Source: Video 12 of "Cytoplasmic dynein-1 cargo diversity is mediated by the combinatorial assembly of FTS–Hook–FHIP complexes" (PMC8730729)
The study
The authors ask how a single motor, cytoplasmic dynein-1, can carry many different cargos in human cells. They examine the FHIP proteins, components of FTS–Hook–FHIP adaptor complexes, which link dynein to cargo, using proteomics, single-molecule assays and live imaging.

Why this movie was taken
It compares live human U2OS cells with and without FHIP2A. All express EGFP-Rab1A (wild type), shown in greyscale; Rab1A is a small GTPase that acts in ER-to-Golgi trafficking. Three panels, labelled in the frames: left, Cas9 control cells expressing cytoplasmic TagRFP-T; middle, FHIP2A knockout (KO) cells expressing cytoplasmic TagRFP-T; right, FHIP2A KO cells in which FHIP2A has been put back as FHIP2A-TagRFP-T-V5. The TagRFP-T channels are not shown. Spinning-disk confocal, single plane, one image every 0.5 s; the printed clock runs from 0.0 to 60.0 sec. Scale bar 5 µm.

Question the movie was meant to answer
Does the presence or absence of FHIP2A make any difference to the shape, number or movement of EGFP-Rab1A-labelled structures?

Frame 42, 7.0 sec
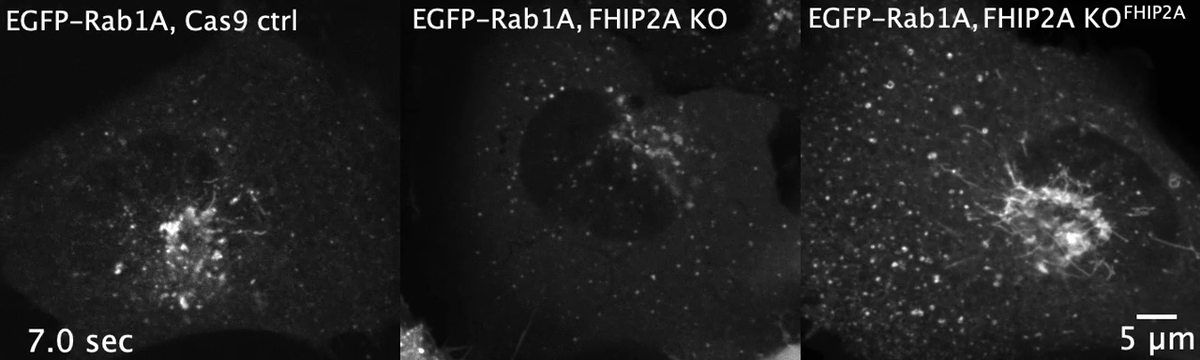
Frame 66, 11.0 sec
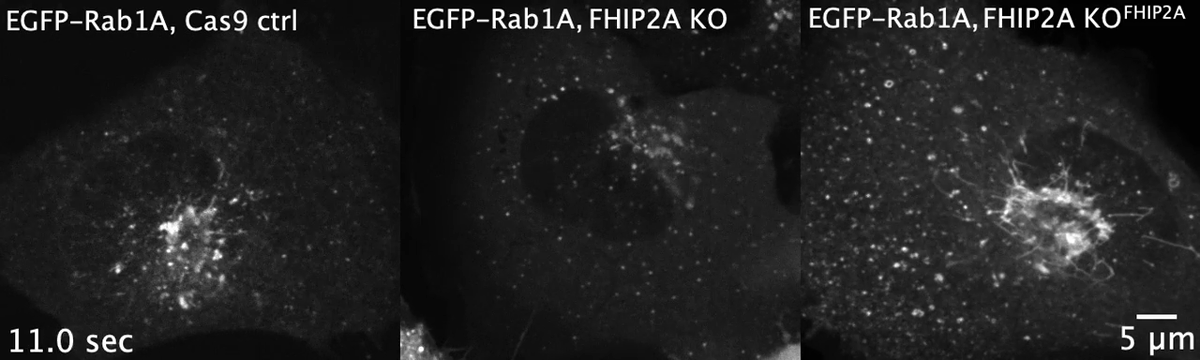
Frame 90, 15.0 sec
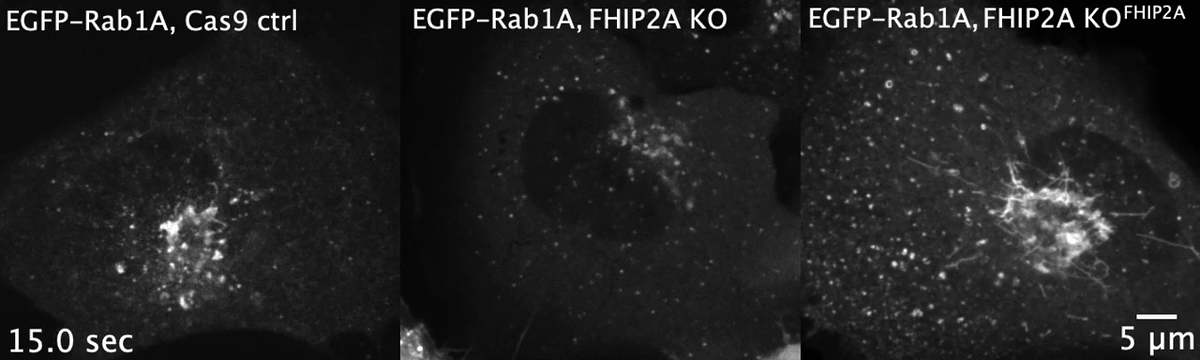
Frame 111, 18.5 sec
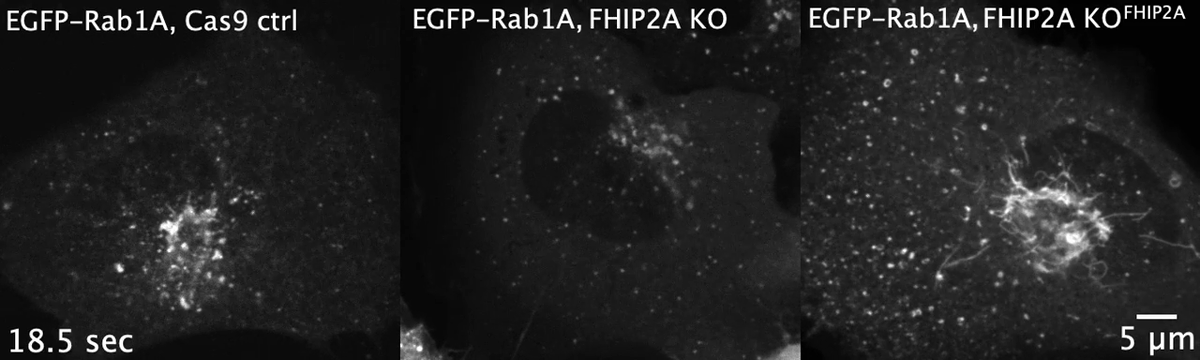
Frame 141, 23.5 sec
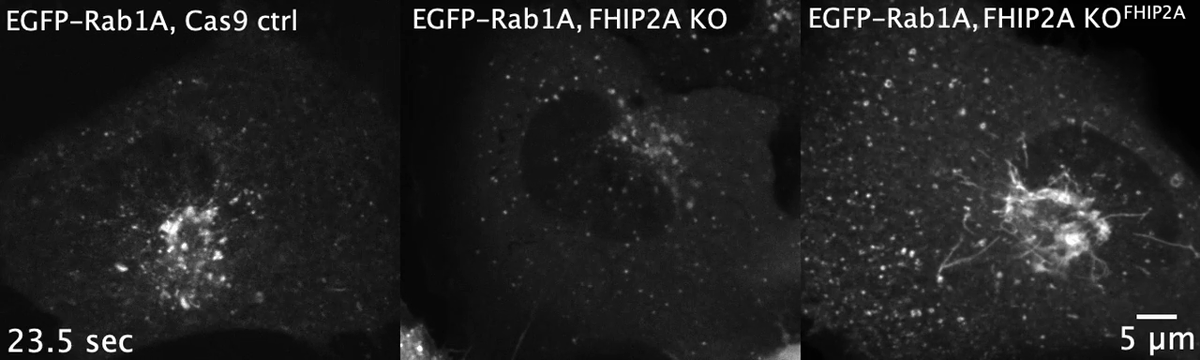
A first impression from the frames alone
Rab1A tubules share a polarity: a fixed outer vesicle and a free inner end that grows toward the Golgi. Seen: the ring-like vesicle, the paired puncta, the forked tubule's base and the punctum at the nuclear edge each stay nearly still while an inner arm lengthens toward the Golgi, slackens or shortens, and in some cases regrows. Outward arms occur but are shorter-lived. Known: GFP-Rab1 tubules elsewhere protrude from rather stationary pre-Golgi vacuoles and move both ways [PMC6182704]. Inference: a minus-end motor concentrated at the free tip, with the rear held at an ER exit site or by a tether, would give this polarity. FHIP2A might then act at tubule tips rather than in whole-vesicle transport.

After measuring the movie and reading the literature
Some Rab1 tubules pivot from fixed outer vesicles
In one cell with FHIP2A put back, 20 of 28 long free membrane tubules had the stiller end away from the Golgi, but this weak bias was not there in the control cell (10 of 20), was reversed for tubules rooted in the Golgi, and FHIP2A was not concentrated at inner tips in a separate movie.

Rab1A marks pre-Golgi membranes, whose tubules are thought to be drawn out by motors on microtubules. The first reader saw, in the FHIP2A add-back cell, tubules with a fixed outer vesicle and a free inner end growing toward the Golgi.

First, what fails or is missing. The control cell shows no such bias (10 of 20 long tubules), the knockout has only 3, and no other Rab1A movie repeats it significantly (8/10, 5/8, 13/22, 6/11 and 2/9). FHIP2A is not enriched at inner tips in Video 11 (9 of 26 and 11 of 22 tubules), though brief loading during growth is not excluded. Dynein, exit sites and microtubules are not imaged with these tubules, so cause is untested.

What is seen: the fork base, a bead near (955,170) and a nuclear-edge punctum are nearly still while inner arms reach several micrometres, retract and return. The nuclear-edge tubule is the clean case: from about 14 s its arm grows from under 1 um to 4-5 um, then shortens to about 2 um. The others are mixed. The fork has an outward arm lasting about ten seconds at a time and its inner arm is detached from the base for part of the movie; automatic tracks there mostly have the outer end moving more. The right-hand tubule runs to the picture edge. Vesicles with no evident tubule are equally still, and extension and retraction steps are balanced at all four sites.

Across the cell, the outer end is stiller in 35 of 62 free tubules, so there is no shared rule. Among long, lasting ones it is 20 of 28, or 12 of 14 sites; false Golgi centres reach that fraction 4% of the time, and the cut-off was chosen after the first pass. Tubules rooted in the Golgi show the reverse (outer end stiller in 6 of 25), as they must. A pooled difference between cells with added FHIP2A (33/46) and others (31/62) is post hoc and rests on seven cells.

The paper plots only tubule number and length and did not count tubules that stayed in place. The nearest known result already describes Rab1 tubules protruding from nearly stationary vacuoles and moving both ways; stationary puncta releasing carriers are also published. What is left as new is a weak inward bias in one cell.

A decisive test would track both ends in many control, KO and add-back cells with microtubules and an exit-site marker.

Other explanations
Likelihoods of rivals are separate judgements and overlap.

1. Genuine inward polarity as a general rule: dynein at the free inner tip, rear held at an ER exit site (about 10%). For: 20/28 long free tubules and 12/14 sites in this cell; 8/10 in the Video 11 WT cell; dynactin p150 on tubular ER-to-Golgi intermediates according to the paper's discussion. Against: control 10/20, Video 9 2/9, all free tubules 35/62, equal extensions and retractions; inner arm of the fork detached from its base for part of the time. No exit-site or dynein marker.

2. FHIP2A enriched at the growing tip (about 5%). Tested in Video 11: FHIP2A lies along the tubule; the inner FHIP2A/Rab1A ratio exceeds the outer in only 9 of 26 WT tubules (p 0.04, opposite direction) and 11 of 22 Q70L tubules (p 0.34). One cell each; inner tips in general, not during growth only; noisy channel, so brief loading is not excluded.

3. Added FHIP2A strengthens outer anchoring or inward pull (about 7%). For: pooled 33/46 with FHIP2A-TagRFP-T v 31/62 with endogenous FHIP2A (Fisher p 0.03). Against: grouping chosen after seeing the counts, tubules treated as independent, 3 v 4 cells, one with a Rab1A mutant, different zooms, Hook movies half as long with Hook overexpressed; Q70L alone only 5/8.

4. Detection artefact (could account for part of the bias): inner ends lie nearer the bright Golgi and end positions jump. For: paths jump between arms at the fork; false centres average 0.56, not 0.50. Against: only 4.3% of false centres reach the observed fraction, the control cell shows no such bias, and the picture series shows real inner-arm movement.

5. Tubule leaving the focal plane, so an end seems to move. Possible at the nuclear edge; not testable in a single plane.

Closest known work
Nearest: PMC6182704 (opened): review of GFP-Rab1 imaging in NRK cells; relatively stationary vacuoles at ER exit sites, highly dynamic long tubules that protrude from them, pinch off and move to the Golgi or the periphery. Same: still vesicle plus dynamic arm. Left as new: only repeated extension and retraction from one vesicle and a weak inward bias in one U2OS cell (20/28).
PMC8750537 (opened): GFP-RAB1 tubules in HeLa tracked toward and away from the Golgi; stationary TNF-alpha puncta release nascent carriers. Differs: whole-carrier movement, not the two ends.
PMC4021352 (opened at passages): motors set motility and shape of ER-to-Golgi carriers; dynein depletion causes tubulation, which does not fit a simple view that dynein alone pulls the tubules out. Differs: VSV-G cargo, no end tracking.
PMC7390636 (opened at passages): COPII stays at stable exit sites while Rab1 carriers leave. Differs: no tubule polarity.
Weigel et al. 2021, cited by the source paper: not found in my searches and not opened.

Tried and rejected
Repeated frames: present and removed. Drift: reference vesicles move under 0.6 um in 60 s. A first pass with mean spread on all free tracks gave 34/62 and with median spread 35/62, so a general polarity was rejected. The long-track cut-off was chosen after that first pass, so its p values are optimistic. A check returned nothing and was redone as; a tracking call stopped at the picture edge and was redone as a check. Straight-line kymographs of the fork's outward arm miss it when it swings, so connected-arm reach was used; that measure jumps when an arm merges or breaks up, so single maxima are not relied on. The same minimum length in pixels was used at slightly different zooms, so counts across movies are only roughly comparable.

